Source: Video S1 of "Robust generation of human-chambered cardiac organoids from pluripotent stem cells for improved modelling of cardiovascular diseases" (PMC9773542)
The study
The authors make three-dimensional cardiac organoids from the human embryonic stem cell line H7, using Wnt modulation, Matrigel and growth factors, then spinner flask culture. They use the organoids to model cardiac hypertrophy by adding endothelin-1 (EDN1) at 50 or 100 ng/ml from about day 28, and assess them over 3 weeks.

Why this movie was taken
It is the untreated control at week 3 of the treatment series; companion movies show the two EDN1 doses. It is a single-panel, label-free brightfield recording (Nikon Eclipse Ti-S, Andor Zyla camera), so grey levels show only how much light passes through the tissue. The paper describes the chamber as a lighter hollow core in the middle of the organoid. Its analysis traces the organoid outline (outer area) and the inner chamber (inner area), and takes the region between them as the wall. No clock or scale bar is visible in the supplied frames, and the frame interval of this file is not stated.

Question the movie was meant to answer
How, if at all, do the outline, the inner region and the wall of an untreated organoid move over time, and with what rate and regularity?

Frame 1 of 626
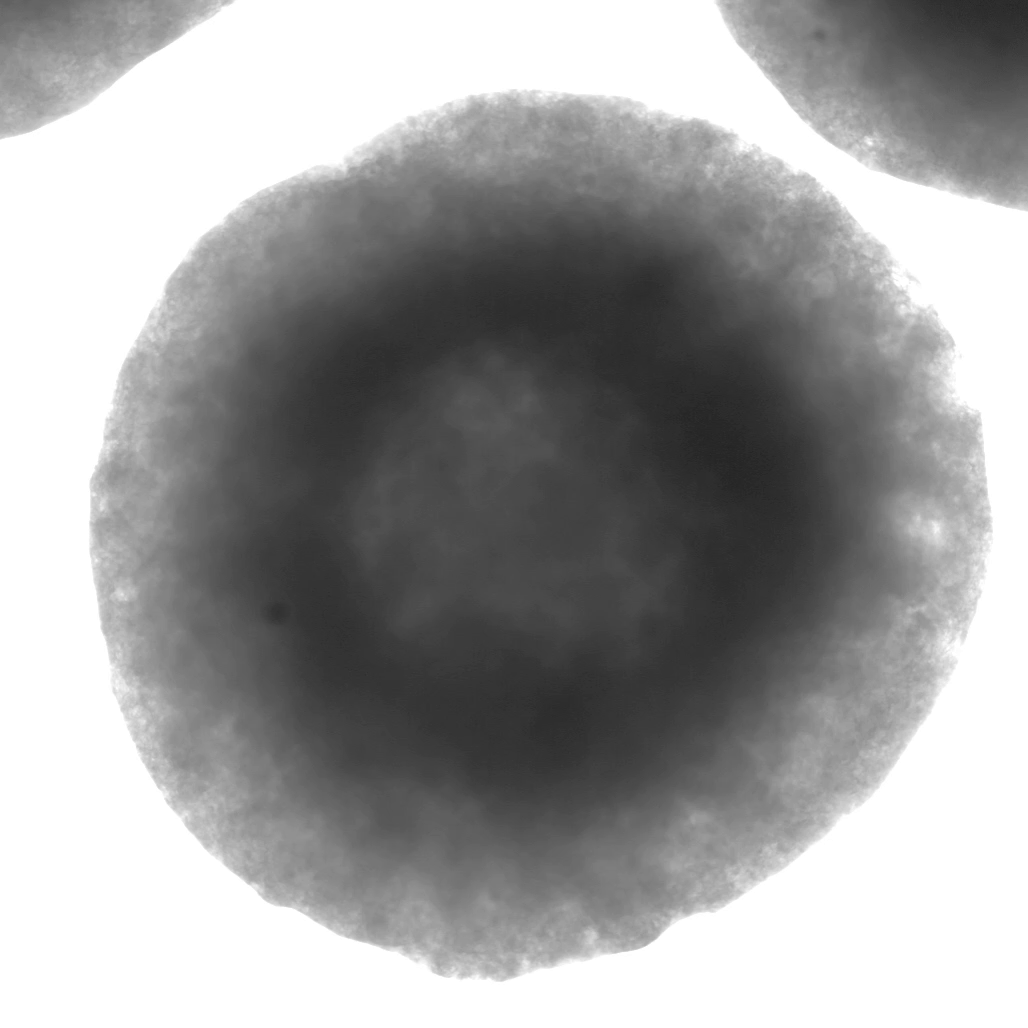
This untreated organoid is a ball of human cardiac tissue, grown from H7 stem cells and at week 3 of the treatment series. Its thick wall encloses a paler centre, which the authors read as a hollow chamber. In brightfield the wall is darkest where light crosses the most tissue, and it thins to a translucent, granular rim. The centre transmits only slightly more light than the dark ring, as expected if tissue still lies above and below a cavity, though a looser or degenerating core could look similar.

In stem-cell-derived heart tissue generally, cardiomyocytes with pacemaker-like activity depolarise spontaneously, gap junctions spread the action potential, and calcium release makes sarcomeres shorten together. If that happens here, the wall should pull inward and relax in repeated cycles, and the chamber outline may move with it. The recording tests whether it does, and how regularly, giving a baseline for endothelin-1, a peptide that drives hypertrophic growth through Gq-coupled receptors.

For now the organoid is intact and nearly round, with a slightly ragged margin and a small pale gap in the wall on one side. A single frame cannot show whether it is contracted, relaxed or quiescent. Parts of two neighbouring organoids lie close by, apparently separate, so they could beat independently.

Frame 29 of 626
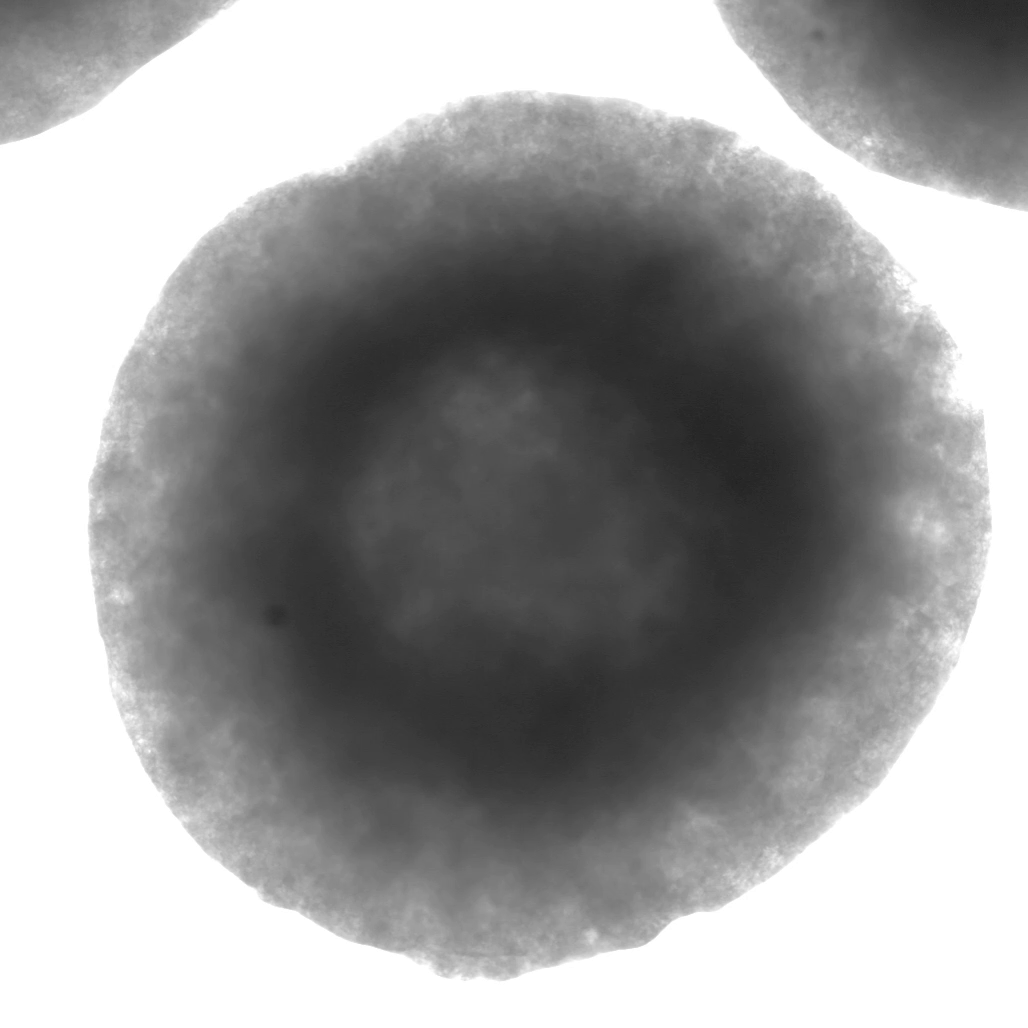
The organoid is finishing a contraction: its wall was shortened at the start and relaxes within about ten frames. Granular landmarks in the wall move outward on every side examined, by about 0.5 to 1% of the organoid's radius. The paler centre, nearly 3% darker at first, regains its brightness by about frame 9. A shift or rolling of the whole body would not spread all sides outward. The dimmer centre probably means more tissue lay in the light path while the muscle was short and the presumed chamber squeezed, though brightfield cannot prove a volume change.

Relaxation implies that calcium is being pumped back into the sarcoplasmic reticulum, freeing sarcomeres to lengthen while elastic tissue restores shape. The neighbour farther from the pale gap relaxes at the same time. The one nearer the gap is out of step: its margin is pulled inward to a peak at frame 9 and is nearly back by 21. All three organoids therefore contain working muscle. Rate and regularity need more beats.

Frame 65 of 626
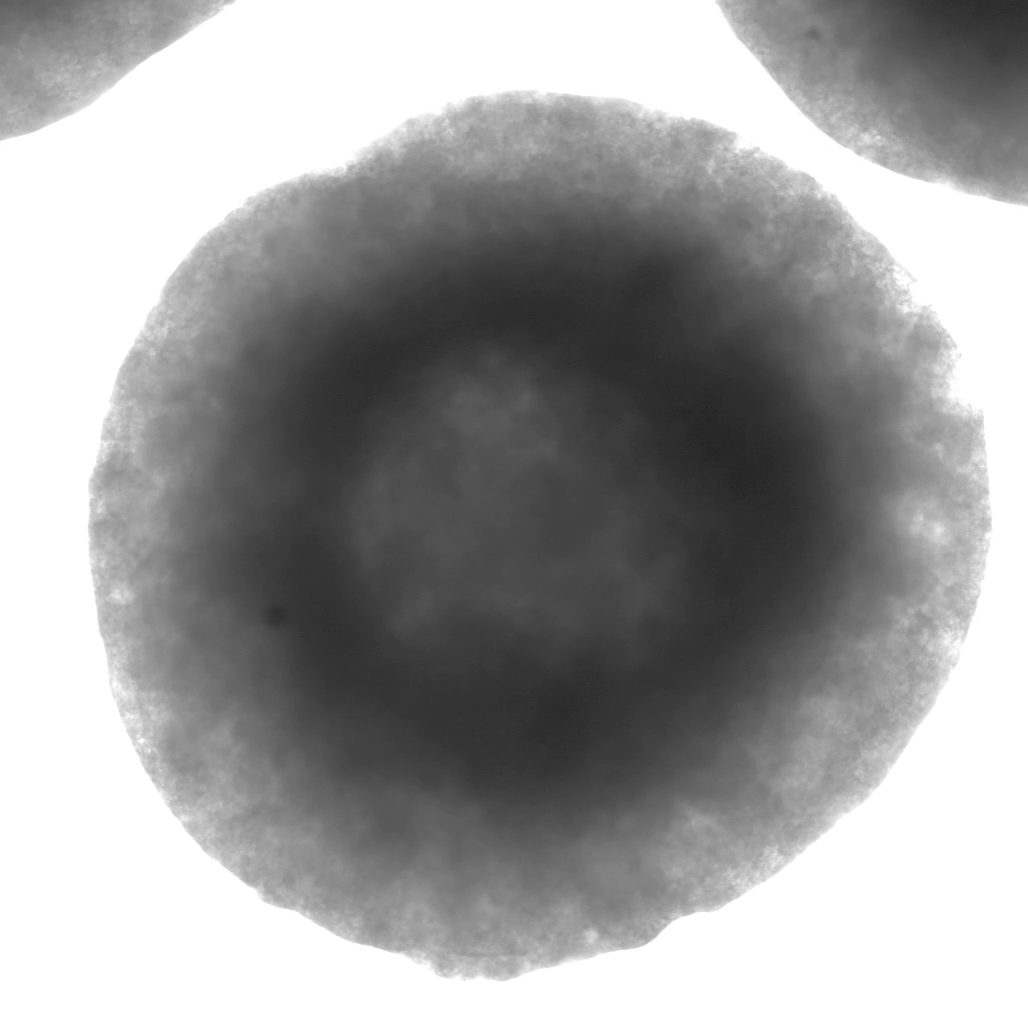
The central organoid makes its first complete beat on view. Its wall rests until about frame 49, is drawn toward the middle from all sides by 55 to 57, and is nearly back by 65, while the paler centre dims by almost 3% and recovers. The pull converges on the organoid's own centre, as expected when coupled cardiomyocytes shorten together around the wall. It comes about 56 frames after the contracted state at the start. The ragged outline barely changes, so inner landmarks show the beat better than the margin.

Both neighbours follow closely: the one farther from the pale gap peaks near frame 61, the nearer one near 65, where this interval ends. Each organoid begins while the others are at a different stage, so a shift of the whole field cannot explain it. The nearer neighbour also trailed this organoid by about eight frames at the previous beat. That could reflect a shared trigger or rhythms that happen to be close; later beats should separate these.

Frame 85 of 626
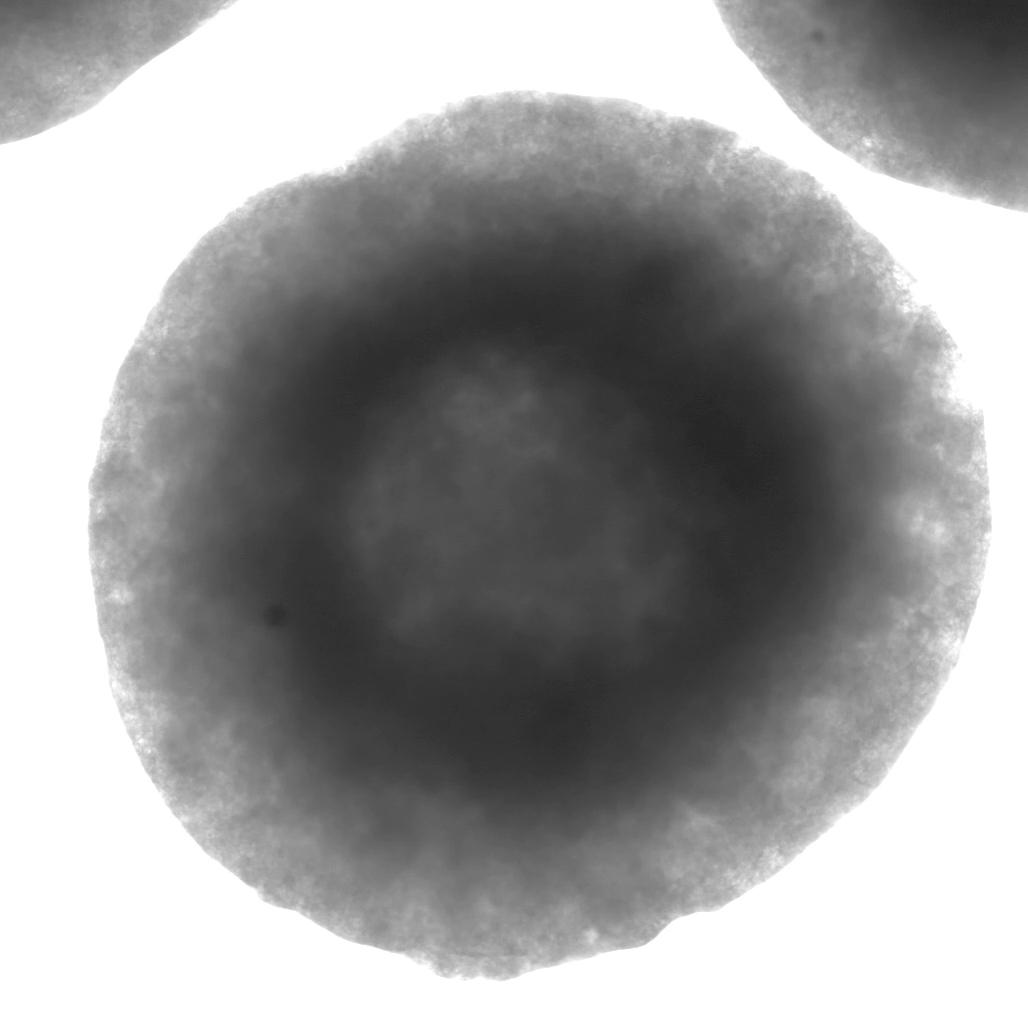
All three organoids relax after their closely spaced beats. The central organoid, first to contract, is also first to settle: its wall landmarks and paler centre are essentially at rest within the first few frames. The neighbour farther from the pale gap regains most of its shape by about frame 73, and the nearer one by about 77, with the dark spot inside its tissue moving back as well. Calcium has probably been cleared from the cytosol, cross-bridges detach, and stretched elastic tissue restores each organoid's length.

The last part of the return is slower than the first, as a faint residual inward displacement fades over the following frames. Such a tail could come from viscoelastic recoil of matrix and non-muscle cells after active force has gone. By frame 85 every organoid is quiet, so this is a shared pause between beats; it does not yet show that their rhythms are linked.

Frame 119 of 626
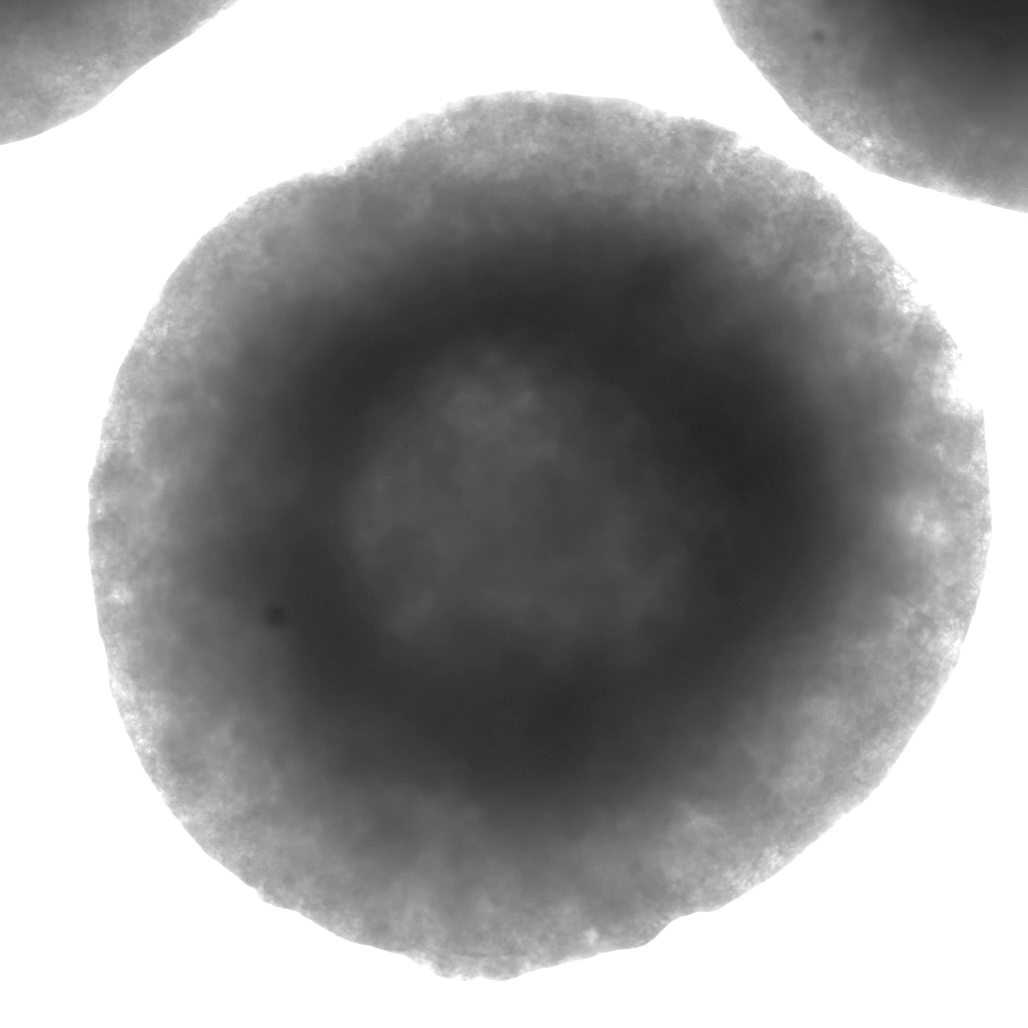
All three organoids are in the pause between beats. In the central one, wall landmarks, the pale gap and the paler centre hold their positions through frame 119, about 60 frames after its contraction near 57. Cytosolic calcium is probably low and sarcomeres long, while pacemaker-like cells drift toward threshold. The pause is already longer than the roughly 56 frames that separated its first two contractions, so its interval varies.

The neighbour nearer the pale gap also stays relaxed, with its margin and inner dark spot steady about 54 frames after its last peak, close to the 56 frames between its first two. The other neighbour is equally still. With only one full interval each, this quiet cannot tell a regular rhythm from an irregular one. The next beats will show whether the organoids again fire close together.

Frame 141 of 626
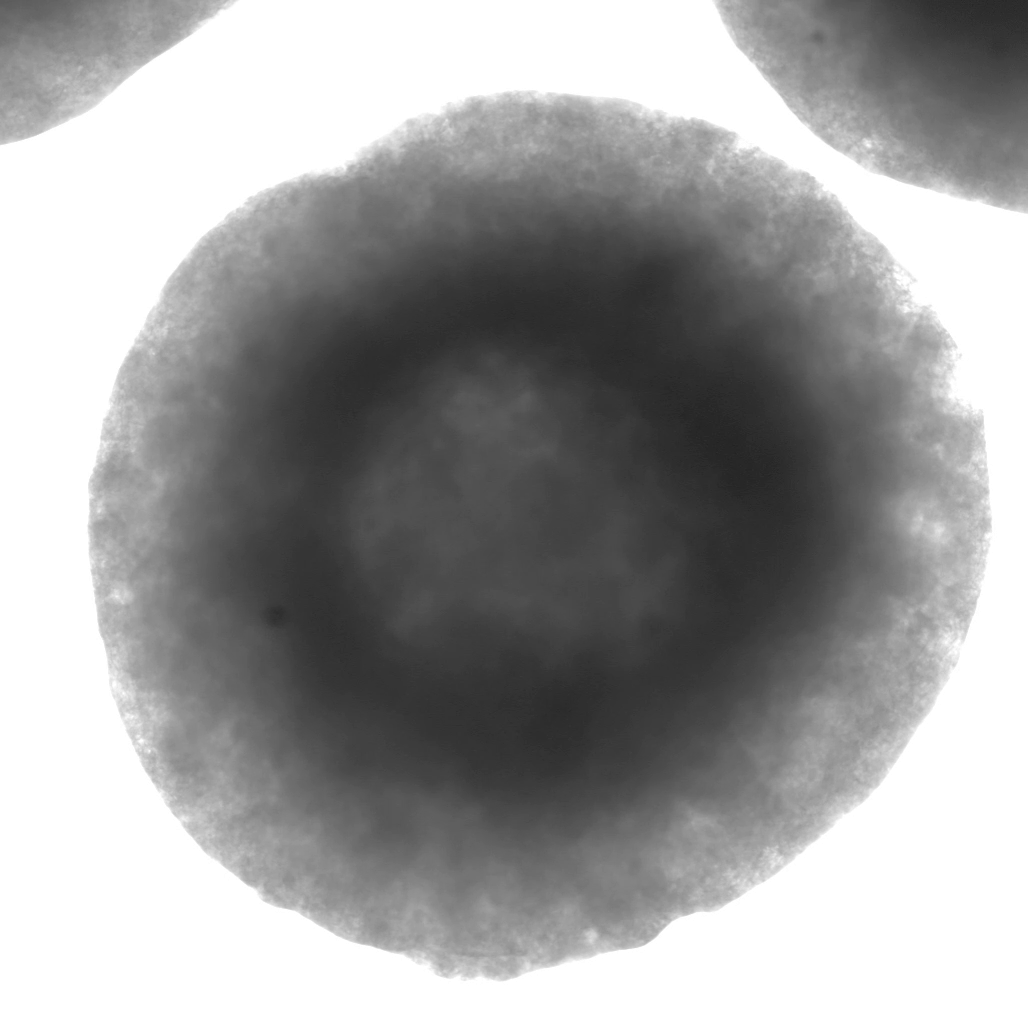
The central organoid beats again. Its wall starts to move just after frame 119, is pulled inward from all sides at about 125 to 127, and is mostly relaxed by 133, while the paler centre dims and brightens again. Landmarks near the outer wall travel up to about 1% of the radius, and those bordering the centre travel less. Calcium release engages cross-bridges and its reuptake probably sets the return. This beat comes about 68 frames after the one near 57, later than the first spacing of about 56.

The neighbour nearer the pale gap twitches at the same time, peaking near frame 125, about 60 frames after its last. It trailed the central organoid by about eight frames before, so the lag has closed. The other neighbour, which joined in last time, stays still. A fixed shared trigger is now less likely, and separate pacemakers with similar periods fit better.

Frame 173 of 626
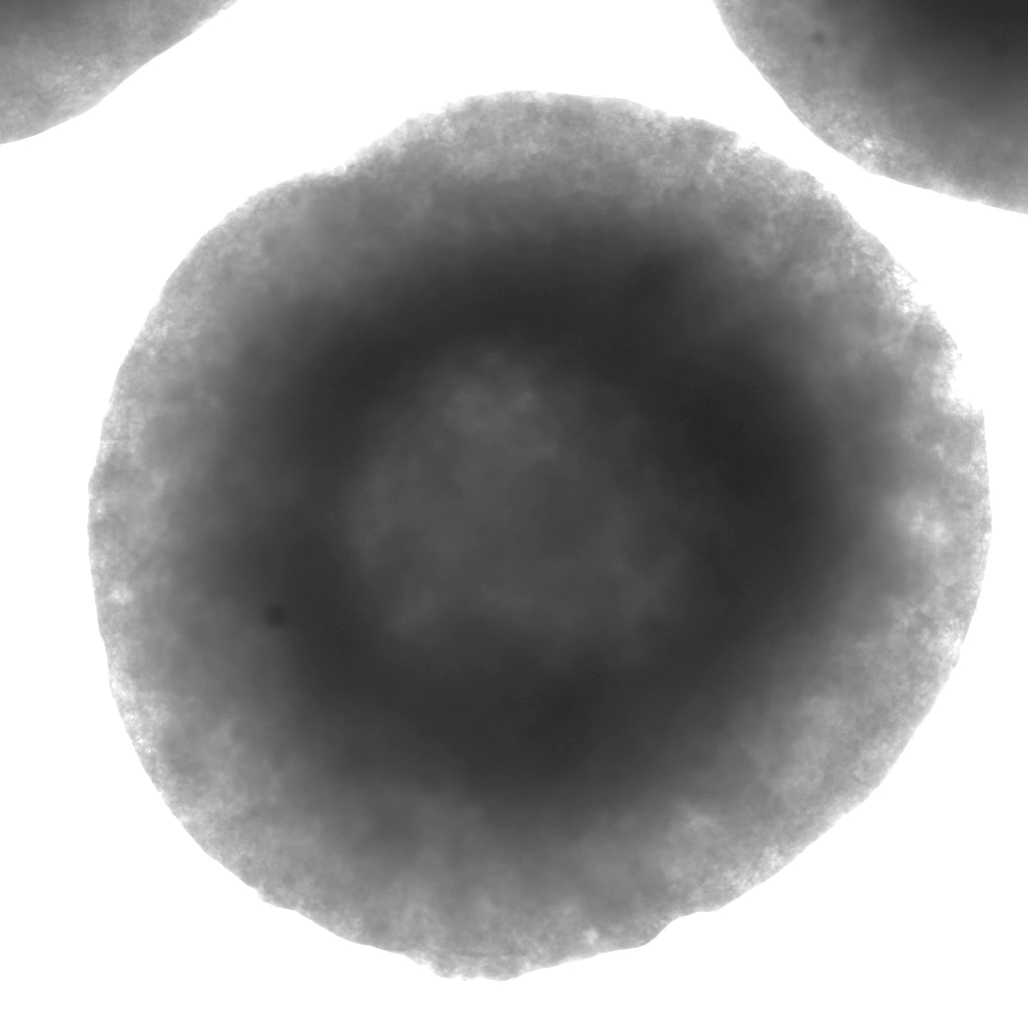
The neighbour farther from the pale gap beats alone. Its margin starts inward after frame 145, peaks near 151 and is mostly back by about 163, roughly 90 frames after its previous contraction. It stayed quiet while both other organoids beat near 125, so its pacemaker is probably running on its own schedule, or an earlier impulse failed to recruit its muscle.

The central organoid and the neighbour nearer the pale gap stay relaxed throughout. Wall landmarks and the paler centre of the central organoid do not move with the lone beat, so a contracting neighbour does not measurably drag it through the medium or dish. Its own earlier movements are therefore its own muscle shortening. By frame 173 it has rested for about 40 frames since relaxing, which is expected with spacings of about 56 to 68 frames. Its pacemaker-like cells are probably nearing threshold.

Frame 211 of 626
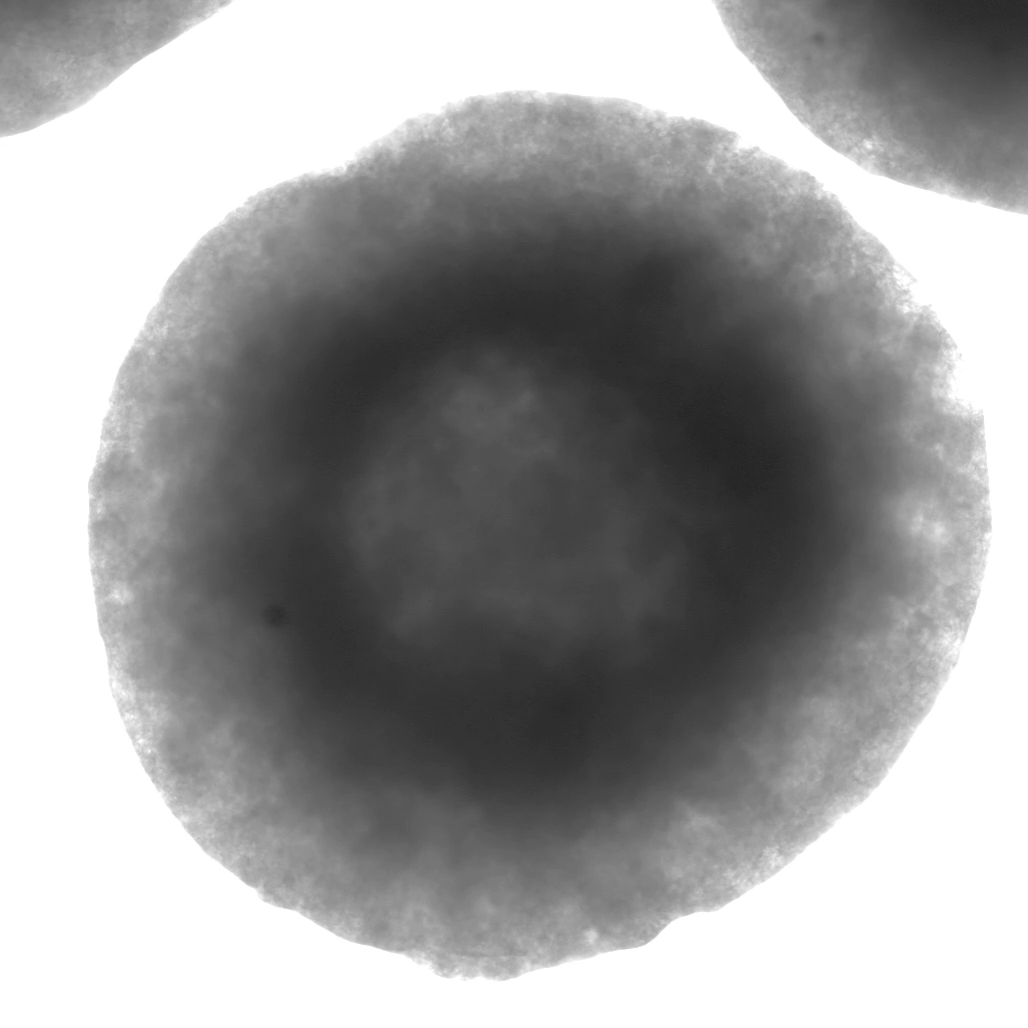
All three organoids beat within this interval, in sequence. The central one goes first: its wall is drawn inward from just after frame 173 to a peak near 179 and is mostly relaxed by 187, with the paler centre dimming as before. The spacing is about 54 frames, after one of about 68, so its rhythm is repeated but uneven. Pacemaker-like cells that vary in how fast they reach threshold would give this, as would variable delay before the impulse spreads.

The neighbour nearer the pale gap follows four frames later, peaking near 183 and mostly back by about 193, some 58 frames after its last pull. The other neighbour stays still until about frame 205 and is fully drawn in at 211, about 60 frames after its lone beat. It contracts while both others are relaxed, and the lag between those two has changed again. Separate pacemakers explain this better than a shared impulse.

